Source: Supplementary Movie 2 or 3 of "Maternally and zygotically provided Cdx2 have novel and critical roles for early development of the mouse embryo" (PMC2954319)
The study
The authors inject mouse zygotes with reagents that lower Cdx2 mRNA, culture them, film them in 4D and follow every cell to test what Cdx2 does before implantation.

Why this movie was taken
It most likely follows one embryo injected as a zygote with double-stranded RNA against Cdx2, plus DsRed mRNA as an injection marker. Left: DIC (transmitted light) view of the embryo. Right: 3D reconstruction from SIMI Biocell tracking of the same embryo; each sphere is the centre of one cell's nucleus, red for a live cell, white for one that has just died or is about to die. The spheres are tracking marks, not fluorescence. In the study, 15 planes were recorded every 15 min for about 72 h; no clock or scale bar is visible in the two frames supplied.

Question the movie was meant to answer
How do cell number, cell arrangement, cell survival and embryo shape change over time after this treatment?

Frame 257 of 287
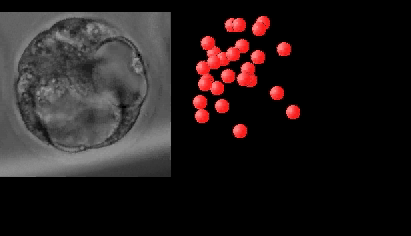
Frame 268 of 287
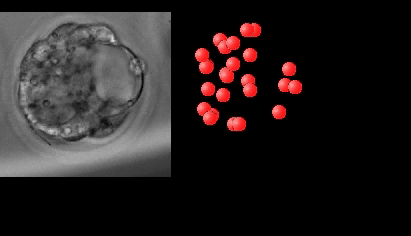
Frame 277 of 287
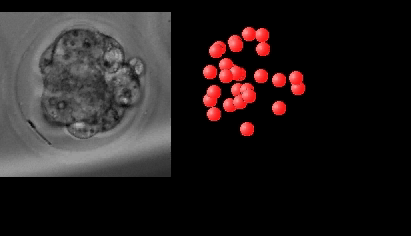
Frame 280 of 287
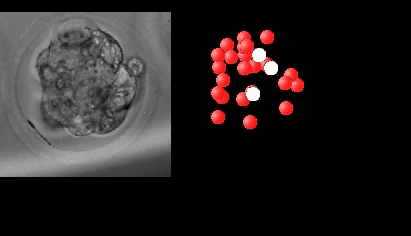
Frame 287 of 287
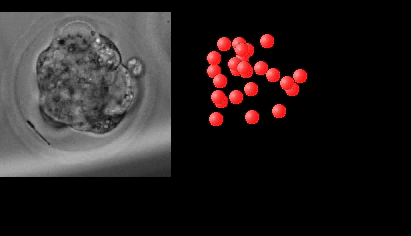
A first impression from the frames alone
A blastocyst that refilled after partial deflation collapses completely and does not re-form its cavity. Seen: the right-hand cavity is large and smooth-walled at frames 268-270. By frame 277 the fluid space is gone, the cells are rounded into a lumpy mass and a wide gap lies inside the zona. By frame 287 the mass has tightened, with only a small pale compartment at the right. Known: normal blastocysts also pulse, but they usually re-expand. Inference: this outer layer can pump but cannot stay sealed, so the presumed Cdx2 knockdown may affect maintenance of the trophectoderm more than the start of cavitation. The film covers only about 2.5 h after the collapse, so permanence is not shown.

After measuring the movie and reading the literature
Cdx2-depleted mouse blastocyst fills, then collapses again
One mouse embryo depleted of Cdx2 pumped up its fluid cavity, partly deflated, and then deflated deeply just before filming ended, a failure that the original paper already reports and pictures for this same embryo.

What could not be tested comes first. No leak assay, junction staining, longer film or control followed equally long after cavitation is available, so the cause of this collapse and its permanence remain open. What follows is one embryo, in one focal plane.

This embryo, from a zygote injected with Cdx2 double-stranded RNA, made a fluid cavity late, from about frame 233. At frames 260-262 the lower fluid space empties while a small right-hand pocket remains; that pocket then enlarges to a smooth-walled chamber by 270-273. Between 274 and 277 it empties too: cells round up and a gap opens inside a zona that has not moved. The traced cross-section falls from about 12,100-13,400 to about 8,000-9,100 pixels, roughly one third; a looser outline that leaks into the zona gave about 20%. No splice or duplicated frame coincides with it.

The first reader was right about the event, but 'completely' and 'does not re-form' go too far. A pale, smooth-walled pocket of about 28 by 47 pixels stands at frames 281-285. It may be modest refilling or a swollen cell. Only about 2.5-2.8 hours follow.

The finding is already published. The abstract says that some depleted embryos begin cavitation but cannot maintain it. The Results report 7 of 9 milder-group embryos cavitating, with collapse of the cavities, and cite Movies 2 and 3. Figure 2F shows this embryo at times resembling frames 261 and 280, that is, around both deflations. Figure 4C shows another collapse.

The best explanation is the authors' own, an inadequately specified outer layer. Lost E-cadherin and polarity transcripts and reduced keratin in other embryos fit it, as does rescue by Cdx2 mRNA. A leaking wall is inference. The reader's suggestion that maintenance suffers more than initiation does not hold for the study: 63% of depleted embryos arrested before cavitation, and in the milder group it was much delayed.

The main rival, ordinary collapse before re-expansion, cannot be ruled out from the movies. The only other embryo with a large cavity, the rescued one, is followed for about 15 frames, against about 28 and 44 frames before the two deflations here. None of the five other movies shows an expanded cavity collapsing in the displayed plane; Movie 2, cited for collapse, shows no obvious cavity there. What remains new is small: the stepwise order of deflation, pocket growth and deflation in one embryo.

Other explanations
1. Ordinary spontaneous collapse caught before re-expansion: about 20%. For: known in human blastocysts and usually followed by re-expansion, with mouse contractions cited (Niimura 2003); only 10 frames follow, with a possible refilling pocket; no time-matched control. Against: rounded outer cells, two deflations in one embryo, and collapse reported across the group.
2. Culture or phototoxic decline, or general dying: about 8%. For: about 72 h of imaging; cells marked dying at 246-247 and 280 (supplied frames). Against: near-100% of controls reported to develop, though control films end earlier (Fig. 2G at 1890').
3. Focus change, rotation or splice: about 2%. Against: gap inside a stationary zona and progressive shrinkage over 274-277.

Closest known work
Nearest: PMC2954319 (source, opened): same embryo, same conclusion; left as new is only the order of two deflations with pocket growth between them. PMC4319684 (opened): maternal-zygotic Cdx2 knockout, 69% of 32 arrest as morulae, with cell death and reduced keratin; same gene loss, no cavity collapse described in the parts read. PMC10546075 (opened in passages): human spontaneous collapse, usually followed by re-expansion; it cites Togashi 2015 for compromised pump or junctions and Niimura 2003 for mouse contractions; same behaviour, no Cdx2 loss. PMC4491087 (Togashi 2015): tried, not available. Strumpf 2005 and Ralston & Rossant 2008: not opened, known only as cited by the source for zygotic Cdx2 loss with a late blastocyst, trophectoderm-maintenance phenotype.

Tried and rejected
Two texture-threshold outlines leaked into the zona or cut out the cavity and were discarded; the leaky one still showed a fall of about 20%. The polar outline was used only where its overlay followed the embryo. Automatic counting of white spheres was not relied on. The rescue movie was rejected as a time-matched control. The splice and duplicate checks found nothing across the collapse but did detect the visible jump at 245-246.

